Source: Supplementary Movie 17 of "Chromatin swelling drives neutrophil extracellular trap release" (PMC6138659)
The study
The authors stimulate human neutrophils, isolated from the blood of healthy donors, to form neutrophil extracellular traps (NETs, DNA released by the cell; the process is called NETosis). They follow single cells with fluorescence and atomic force microscopy to study the physical side of the process.

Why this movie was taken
It is part of a test of the role of adhesion, comparing differently coated surfaces. Left: cells on an uncoated ibidi treat substrate. Right: cells on ibidi treat coated with PLL-g-PEG, poly(L-lysine)-graft-poly(ethylene glycol), used to passivate the surface. Both are stimulated with PMA. Chromatin is stained with Hoechst 33342, shown in grey; no membrane marker is shown. Conventional (wide-field) fluorescence; the left panel is labelled 37°C. The printed clock runs from 0 h 06 min to 3 h 34 min, about one frame per minute. Scale bars 30 µm. The right panel is black in the last frame; whether its recording ended earlier is not stated.

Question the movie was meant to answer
Does the surface the neutrophils sit on affect what their chromatin does after PMA stimulation, and when?

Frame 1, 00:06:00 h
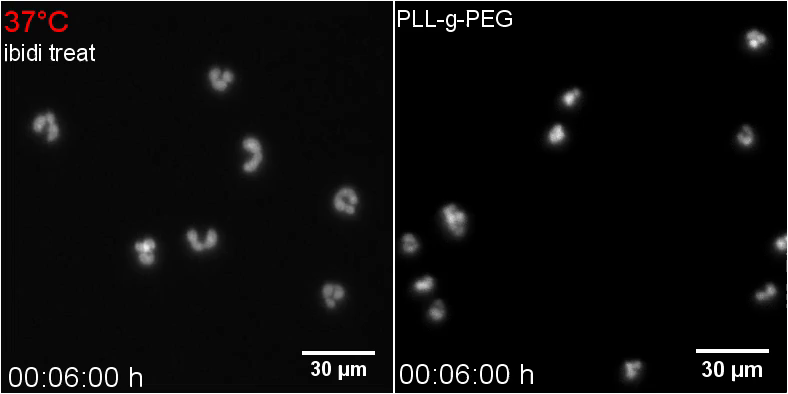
These are human neutrophils, short-lived blood cells that pack their DNA into several condensed lobes joined by thin bridges, a shape thought to help them squeeze through tissue. Hoechst reports only that DNA, so the cell edge, granules and adhesion contacts are unseen. From other work, PMA activates protein kinase C and, through it, the NADPH oxidase; the resulting oxidants help free granule proteases such as elastase, which cut histones. Chromatin then loosens, lobes merge, the nuclear envelope breaks, and DNA swells to fill the cell until the plasma membrane ruptures and a NET escapes. Neutrophils also grip surfaces through integrins, which feed signals and cytoskeletal tension into the cell. PLL-g-PEG should limit that grip, so the comparison asks whether chromatin needs it to decondense.

At 6 minutes, neutrophils on both surfaces still hold compact chromatin, and none shows a diffuse DNA cloud. On ibidi treat, the seven nuclei lie open as horseshoes, rings and clusters with distinct lobes. On PLL-g-PEG, most nuclei look smaller, with crowded lobes, probably because rounder, less spread cells stack their lobes in depth, though focus could contribute. The one larger, lumpy signal there may be two touching cells, so it is not evidence of early swelling.

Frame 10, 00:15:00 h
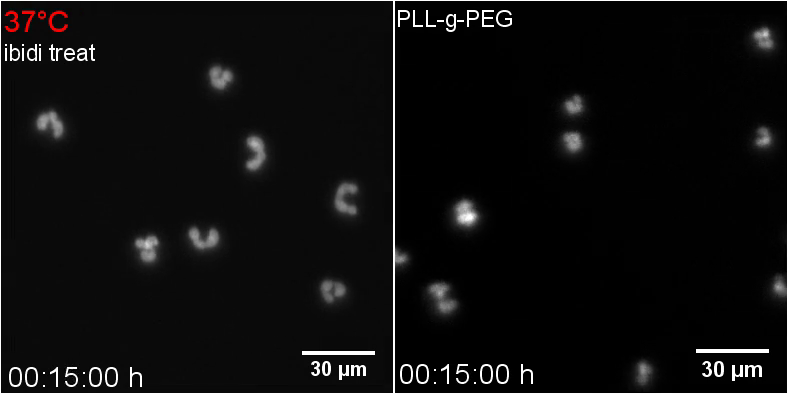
Both populations are still in the lag before decondensation: PMA signalling is probably building oxidants and freeing proteases, but nine minutes on, lobes remain separate and no DNA has spread out. What differs is how firmly the cells are held. On ibidi treat, neutrophils stay almost in place and keep their lobe arrangements, as expected of anchored cells. The exception is the ring-shaped nucleus, which opens into a C by about 12 minutes, probably because cytoskeletal forces shift its linked lobes; this is reshaping, not loosening of chromatin.

On PLL-g-PEG, most nuclei shift the same way by roughly 2–7 µm, while their lobe patterns change from minute to minute. The shared direction suggests passive drift of cells or stage, and the changing patterns suggest weakly held cells turning over. One neutrophil moves the opposite way, so some active motility is possible. Two neutrophils that began about 12 µm apart draw together until their nuclei lie only about 7 µm apart, so cells here meet and probably touch. The large signal briefly separates into two lobed masses, supporting a second such pair.

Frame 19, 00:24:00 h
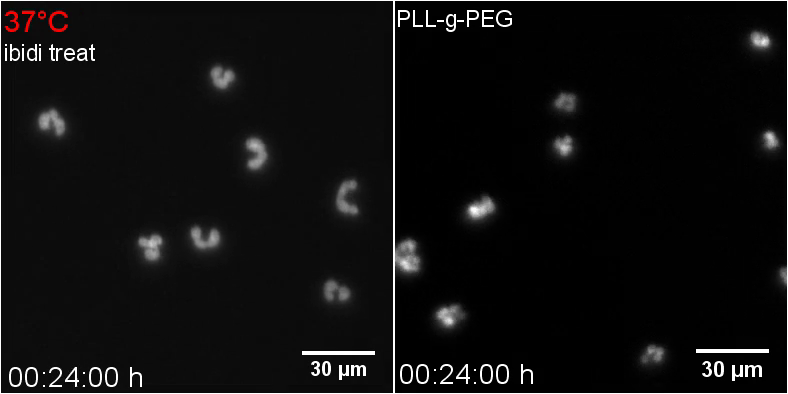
Chromatin is still condensed on both surfaces at 24 minutes, so PMA signalling has not yet visibly loosened it. On ibidi treat, neutrophils move by less than about two micrometres and keep recognisable lobes. The uppermost nucleus opens from a tight cluster into a U while its lobes stay compact, so its linked lobes have probably been rearranged by the cytoskeleton or by slight cell rotation.

On PLL-g-PEG, the cells now move several micrometres in different directions. Stage drift alone cannot explain that; loosely held cells rolling in local flow, or pushing themselves along, could. The two neutrophils that met earlier stay together and now give one large signal, which alternates with the other large signal between paired masses and one compact, brighter mass. That reversal fits DNA stacking in depth as touching cells turn over, rather than chromatin condensing or swelling. Another large, multilobed signal enters at the edge, probably also a cell pair. Weak attachment is evident, but its effect on NETosis is not yet testable.

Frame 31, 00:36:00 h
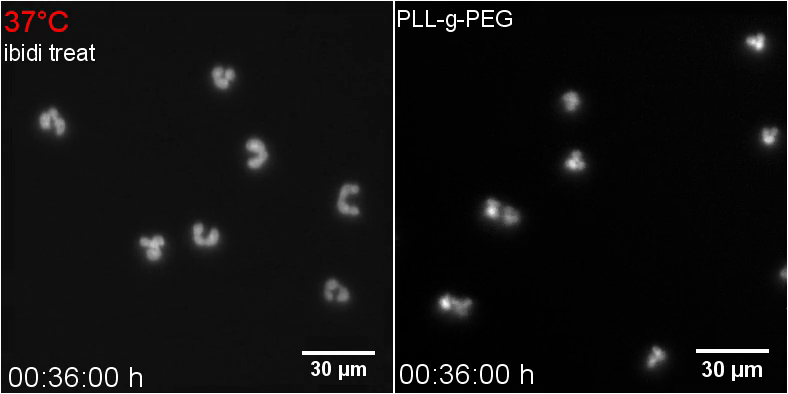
Neutrophils on both surfaces remain in the lag before decondensation at 36 minutes: lobes stay distinct and no nucleus has swollen into a smooth, dim mass. On ibidi treat, the anchored cells barely move. Small adjustments, such as the C-shaped nucleus curling its upper arm inward, probably reflect cytoskeletal forces on lobes that are still condensed.

On PLL-g-PEG, cells keep turning and shifting; one in the middle moves about 7 µm. The two large signals brighten as they become compact, then open by 36 minutes into two side-by-side masses, each about the size of a neighbouring single nucleus. This strengthens the reading of touching cell pairs that roll over one another, and argues against a single tumbling nucleus. From other work, PMA activates β2 integrins and makes neutrophils clump, so cells denied a grip on the surface may be holding each other, which would mean passivation does not remove all adhesion. The large signal at the edge shrinks abruptly between 26 and 28 minutes and then leaves, consistent with a loosely held pair moving out of the field.

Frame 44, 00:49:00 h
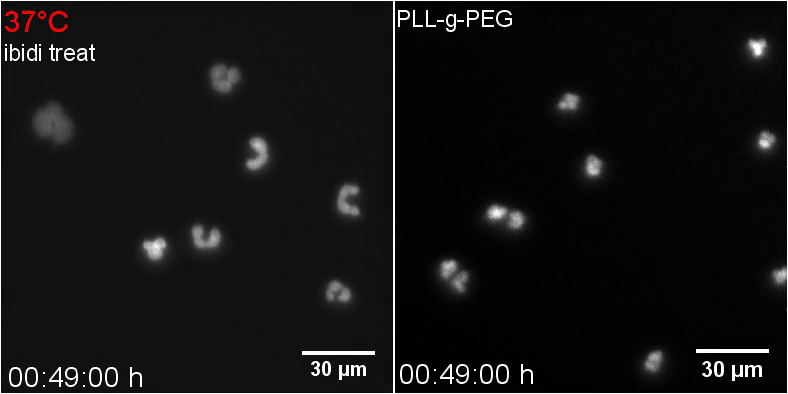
Chromatin decondensation has now begun on ibidi treat, in two neutrophils that differ in pace. The uppermost nucleus starts first, at about 37 minutes, and widens and fades gradually while its lobes stay visible. The upper-left cell starts at about 42 minutes and is much faster: one lobe dims before the others, and by 49 they have largely merged into a mass about 16 µm wide, up from about 10 µm. Its total Hoechst signal hardly changes, so the same DNA has spread over a larger area; sharp neighbours argue against a general focus shift. Oxidants and proteases have probably weakened histone-DNA binding enough for chromatin to expand by its own entropic pressure, so a long lag gives way to swelling. The rounded outline suggests the DNA is still confined, with no NET released. The other five stay compact or nearly so, so both timing and speed vary between cells.

On PLL-g-PEG, chromatin remains condensed while cells shift and turn; both large signals now resolve into two nuclei each, confirming pairs. Two early starters are too few to credit adhesion.

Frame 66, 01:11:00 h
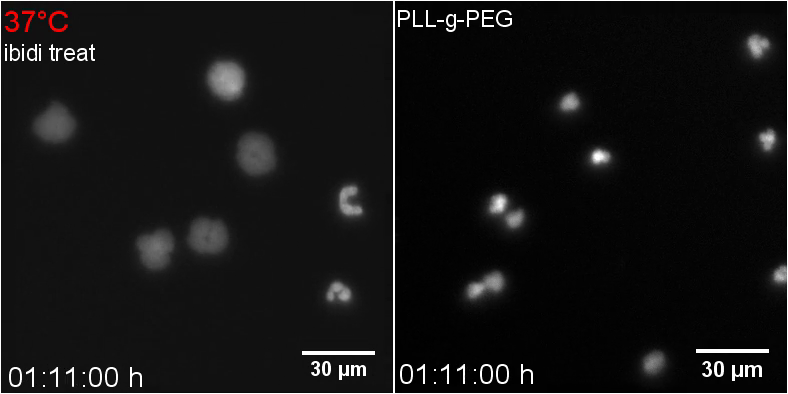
Chromatin decondensation has spread to five of the seven neutrophils on ibidi treat. The middle C-shaped nucleus and the U-shaped one swell from about 49 minutes, and by about 60 their arms have met in dim masses about 16 µm wide; the three-lobed nucleus follows from about 56. Swelling then slows with outlines still rounded, so the DNA probably presses against the cell boundary.

The uppermost neutrophil has gone further. Its loosened chromatin draws back into a smooth ball about 11 µm wide by 60 minutes, then jumps to about 15 µm from 70, and its total Hoechst signal doubles by 71. Swelling in the other cells left that total almost unchanged, so dye entering through a ruptured plasma membrane is the likeliest cause, making this probably the first NET release.

On PLL-g-PEG, cells stop rolling and shifting by about 65–70 minutes, so their earlier movement was probably more than passive flow. Several nuclei start to decondense too: those near the top and bottom edges widen by about a quarter from 55 minutes, lose their lobes and dim. Swelling starts later here than in the first ibidi treat cells, but few are sampled.

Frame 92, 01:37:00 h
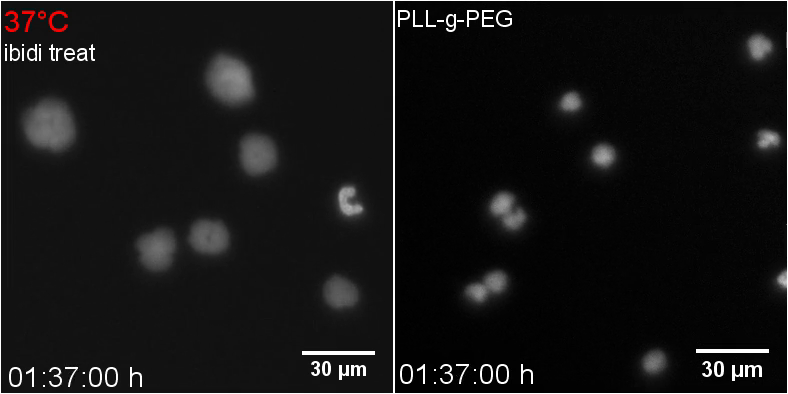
A second neutrophil on ibidi treat, the upper-left one, has probably ruptured and begun releasing a NET. From about 70 minutes its chromatin draws in from about 17 to 13 µm and brightens, while its total Hoechst signal rises only slightly, so the DNA is mainly being packed closer. At 91 it jumps, reaching about 20 µm by 93 and 22 by 97, and the total rises about 1.8-fold. Contraction would fit the cell losing its grip and rounding up around swollen DNA; the jump with dye gain fits the plasma membrane failing, though no membrane marker confirms it. The uppermost neutrophil went through the same order, and its chromatin has since spread to about 20 µm.

The lower-right neutrophil decondenses between about 76 and 93 minutes, making six of seven. The nucleus that opened from a ring stays condensed, while three swollen nuclei largely hold their size.

On PLL-g-PEG, nearly all nuclei keep decondensing in place, turning smoother, wider and dimmer; the central one widens by about 40%. A human neutrophil is only about 10 µm across [PMC9813678], so chromatin may fill much of a rounded cell while still looking small. No burst occurs yet.

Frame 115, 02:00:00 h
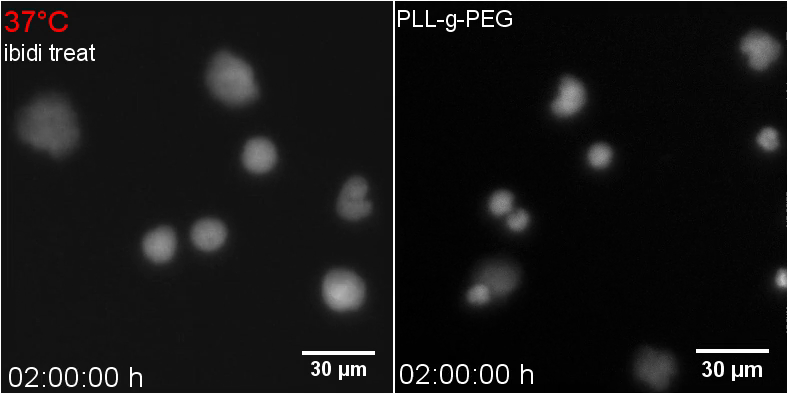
Neutrophils on PLL-g-PEG now burst too, so passivation has not blocked NETosis. One member of the lower pair abruptly expands from about 10 to nearly 20 µm and dims at 98 minutes while its partner stays compact, suggesting a decision made within each cell; three more nuclei expand at 112, 114 and 118. Each jump takes only minutes, and in the two most isolated cells the total Hoechst signal about doubles, the same signature as on ibidi treat, so their plasma membranes probably fail as well. The chromatin had already decondensed before these bursts, but within small, round outlines instead of the broad masses seen on ibidi treat, as expected inside rounded cells.

On ibidi treat, the nucleus that opened from a ring decondenses from about 102 minutes, the last of seven. The three plateaued masses round up to about 14 µm and brighten, probably as cells detach and retract; in the same study's membrane-labelled movie, cells filled with chromatin shrink and round in this way. The lower-right neutrophil contracts to about 12 µm within about three minutes, by 100, waits, then jumps to 18 µm from 118, supporting contraction before probable rupture. Burst times now overlap between surfaces.

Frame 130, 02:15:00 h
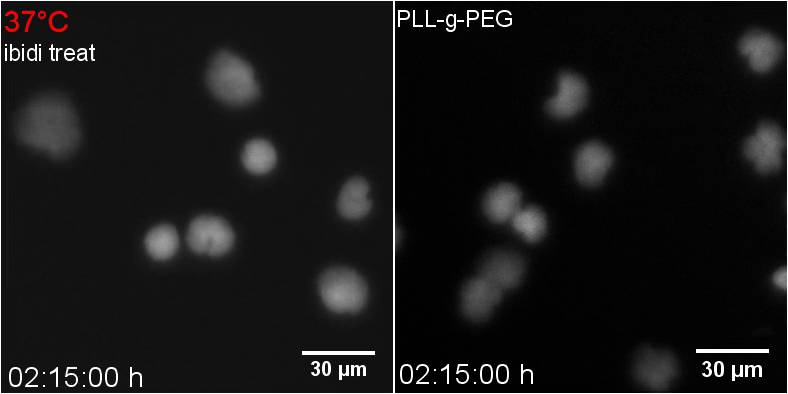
Most neutrophils on PLL-g-PEG have now burst, in rapid steps: between 122 and 125 minutes the central nucleus, the one near the right edge and the compact partner in the lower pair each expand from about 9–10 to at least 16 µm. Both members of the upper pair follow at 133 and 134 minutes, and DNA spreads in suddenly at the left edge at 121, probably from a cell bursting just out of view. All nine nuclei followed are now expanded. After each fast step the clouds go on widening more slowly, as if stored swelling pressure is released quickly and the DNA gel then relaxes. The upper pair expands almost together but the lower pair more than 20 minutes apart, so coordination between touching cells remains unproven.

Clover-shaped clouds near the right and bottom edges need not mean unmerged lobes: the bottom one came from a smooth disc, so something may restrain the DNA locally as it expands.

On ibidi treat, one rounded mass jumps from about 14 to 18 µm at 132–135 minutes, probably the fourth rupture. Three neutrophils have not yet burst, so early decondensation there did not guarantee early rupture.

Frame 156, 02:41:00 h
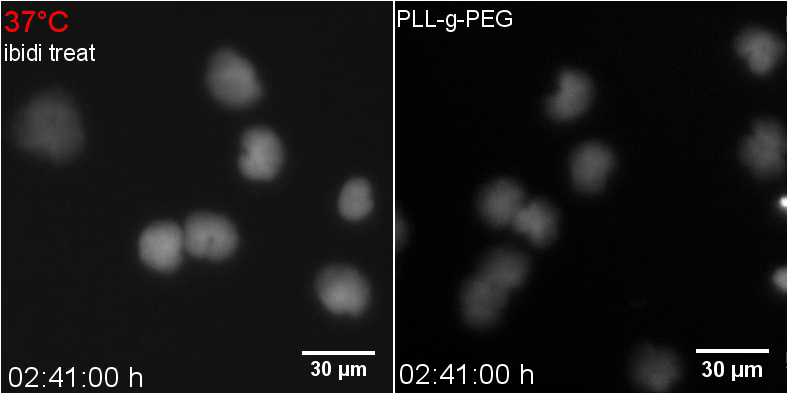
Two more neutrophils on ibidi treat probably rupture, making six of seven. Their decondensed chromatin stays as smooth balls about 14 µm wide until one expands at 140 minutes and the other at 144, each to roughly 19 by 22 µm, with further growth only slow. The first gains about half again in total Hoechst signal. This again fits a swollen DNA gel held back until the plasma membrane fails. Because these two cells are not touching, their near-simultaneous bursts show that similar timing does not require contact. The seventh neutrophil loses its chromatin indentation while staying about 14 µm wide, suggesting rounding before rupture.

One released cloud has a deep notch although its precursor was smooth, so local restraint of expanding DNA probably occurs on this surface as well.

On PLL-g-PEG, most clouds creep wider by about a tenth while dimming, so the DNA gel probably keeps relaxing after the fast step; bleaching may add to the fading. At the left edge the DNA cloud enlarges and brightens within one minute at 159, which could be another neutrophil bursting at the border of the view.

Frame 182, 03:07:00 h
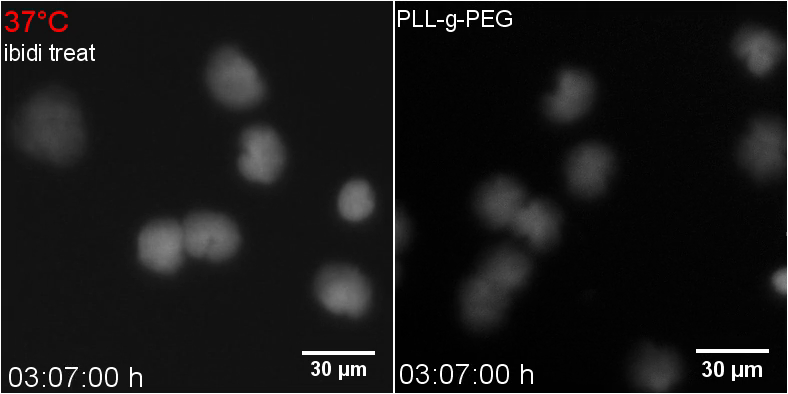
The released chromatin has largely settled on both surfaces, and no cell fully in view bursts in these 26 minutes. Expanded clouds still widen by a few percent, up to about a tenth, while dimming, and their notches and clover outlines persist. A freely flowing droplet would round up, so the DNA probably behaves as an entangled gel, with its swelling pressure nearly spent.

On PLL-g-PEG, the clouds stay in place. These cells had already stopped rolling and shifting about half an hour or more before they burst, so spilled DNA sticking to the surface is not needed to explain their rest; lost motility or settling could.

On ibidi treat, the seventh neutrophil becomes rounder and smoother without expanding. Its Hoechst signal goes on rising slowly while that of the burst clouds falls, which fits a cell still intact. Decondensed chromatin alone evidently does not set when the membrane fails.

A bright, compact nucleus at the PLL-g-PEG edge disappears at about 165–168 minutes with no clear cloud replacing it, so it more likely drifted away than burst. Its neighbour stays small but is cut off, leaving its stage uncertain.

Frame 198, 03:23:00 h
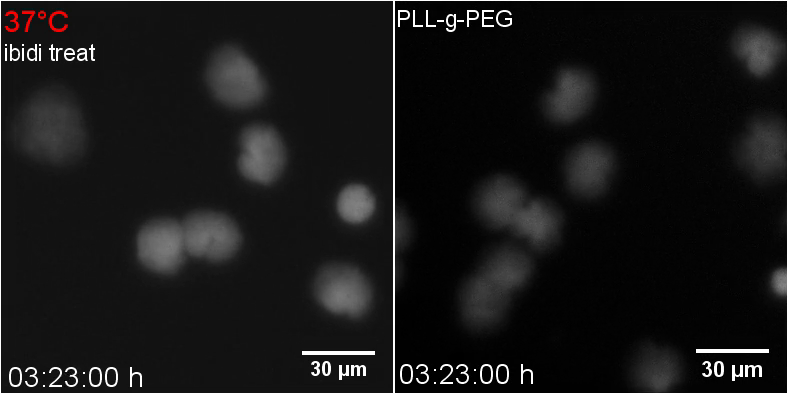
The released chromatin is close to mechanical rest on both surfaces: over 16 minutes the clouds widen by only a few percent, keep their notches and positions and fade only slightly, as expected of an entangled DNA gel with little swelling pressure left.

The seventh neutrophil on ibidi treat is the one still changing. Its chromatin goes from slightly elongated to an almost perfect disc about 15 µm wide, with a sharp edge and no burst. That fits loosened DNA pressing evenly against a boundary that still holds, probably the plasma membrane. About 100 minutes after it began decondensing, it has waited longer than the two late-bursting cells, which took roughly 90, so membrane strength or cytoskeletal breakdown probably varies between cells.

On PLL-g-PEG, a very bright, compact signal touches the edge at 198 minutes, is gone a minute later and flashes back at 201. Such coming and going fits a loose neutrophil with condensed chromatin, or DNA-stained debris, drifting past. The cut-off nucleus below it stays small, so not every neutrophil there has clearly burst.

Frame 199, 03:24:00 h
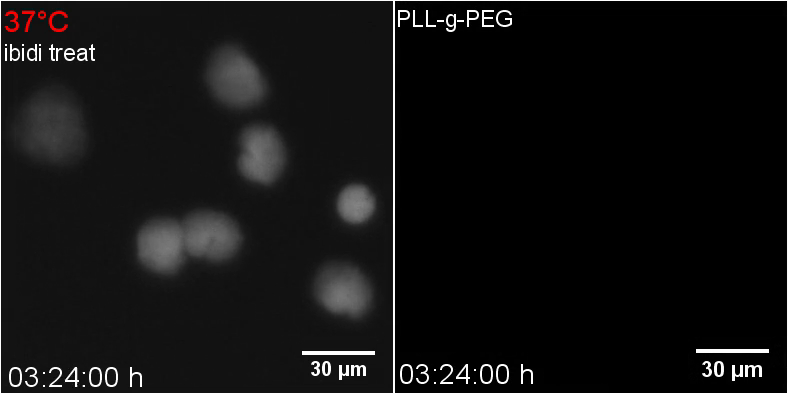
The neutrophils on ibidi treat do not visibly change in this minute: six expanded DNA clouds keep their outlines, and the seventh cell still holds its chromatin as a sharp disc about 15 µm wide, probably behind an intact membrane.

On PLL-g-PEG, the Hoechst signal disappears from every cloud and from the cut-off nucleus at once, with no fading or movement beforehand, and even the faint background goes. Nuclease digestion or detachment would probably strike clouds at different times and leave fragments or haze, so the recording most likely ended here. The last usable state on that surface is therefore 203 minutes, with the cut-off nucleus unresolved.

Up to then, neutrophils on PLL-g-PEG decondensed inside small, round outlines instead of the broad, spread masses seen on ibidi treat, but all nine followed expanded between about 98 and 134 minutes, within the roughly 70–144 minute range on ibidi treat. Firm adhesion thus seems to shape how decondensation looks more than whether DNA expands, though only one field per surface is shown.

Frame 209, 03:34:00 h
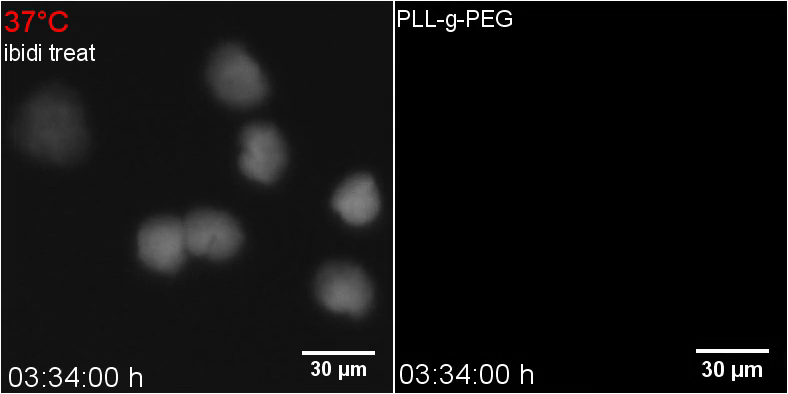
The seventh neutrophil on ibidi treat has probably ruptured at last, so all seven there have now expanded their chromatin. Its smooth disc, about 15 µm wide, becomes an angular cloud of roughly 19 by 20 µm between 204 and 206 minutes, then grows little more. Its total Hoechst signal rises by about 40% in the same two minutes, as in the earlier bursts. This supports the reading that an intact boundary, probably the plasma membrane, was holding back swollen DNA, here for about 100 minutes after decondensation began. Expansion is lopsided: one side barely moves while others bulge and an indentation forms. Probably the membrane opened locally, or its remnants or surface contacts still restrain part of the DNA gel. The six older clouds hardly change.

The expansion range on ibidi treat now extends from about 70 to 205 minutes. It still spans the 98–134 minutes seen on PLL-g-PEG, where nothing more is recorded. Neither surface prevents expansion, but these few cells cannot show whether adhesion shifts its timing.

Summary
Neutrophils store DNA in condensed lobes. From other work, PMA drives oxidants and granule proteases that loosen this chromatin, which then swells until the membrane fails. Hoechst shows only the DNA, so rupture here is inferred.

Until about 36 minutes chromatin stayed lobed on both surfaces. Neutrophils on ibidi treat held their places, while those on PLL-g-PEG rolled, shifted and paired until they came to rest by about 65–70 minutes. On ibidi treat, decondensation began cell by cell between about 37 and 102 minutes, mostly spreading DNA into dim masses about 16 µm wide. These usually drew in to smooth, brighter balls, then expanded abruptly to about 18–22 µm, between 70 and 205 minutes.

On PLL-g-PEG, nuclei decondensed from about 55 minutes inside small, round outlines, widening 1.2- to 1.6-fold, and all nine followed jumped to clouds at least 16 µm wide between about 98 and 134 minutes. Clouds on both surfaces then crept wider ever more slowly, like a relaxing DNA gel. The PLL-g-PEG signal ends after 203 minutes.

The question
The movie answers partly. Passivation did not prevent chromatin decondensation or expansion: all seven neutrophils on ibidi treat and all nine followed on PLL-g-PEG expanded. This agrees with a later study in which neutrophils did not adhere to PLL-g-PEG and still made NETs after PMA, but not after LPS [PMC6781793]. The surface was associated with a different shape of decondensation: by 71 minutes chromatin lay in broad masses on ibidi treat, but on PLL-g-PEG it loosened within outlines no wider than a rounded neutrophil.

Timing is unresolved. Swelling became visible somewhat later on PLL-g-PEG, but rounded cells hide early swelling, and expansion times overlap, with typical values near two hours on both surfaces. The ibidi treat cells are the same ones shown as the 37 °C example in the paper's temperature movie, so the two panels may not come from one parallel experiment. One field per surface cannot establish a timing effect.

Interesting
The abrupt jump brings a gain in total Hoechst signal of about 1.4- to 2.4-fold within a few minutes in the cells that can be measured alone, on both surfaces, whereas swelling and contraction change it little. On ibidi treat the cells measured alone end at nearly the same total, as expected if dye reaches all the DNA once the plasma membrane opens. I am fairly confident; a membrane-impermeant DNA dye would test it.

Decondensed chromatin on ibidi treat often contracts before it expands. In the same study's membrane-labelled and contact-imaging movies, adherent neutrophils retract and round up, which is the likely cause. Imaging a membrane dye and the contact area in the same cells would test it.

Expansion spans about 36 minutes on PLL-g-PEG but 135 on ibidi treat, where one neutrophil held swollen DNA for about 100 minutes. Adhesion might make rupture time more variable. My confidence is low, because one late cell accounts for much of the spread and a cloud at the PLL-g-PEG edge still enlarged suddenly at 159 minutes. Many cells from several donors would test it.

Notches persist in clouds for an hour or more, and some appear as smooth chromatin expands. Membrane remnants, surface contacts or crosslinks may restrain the DNA gel; membrane and lamin labels would show whether remnants sit there.

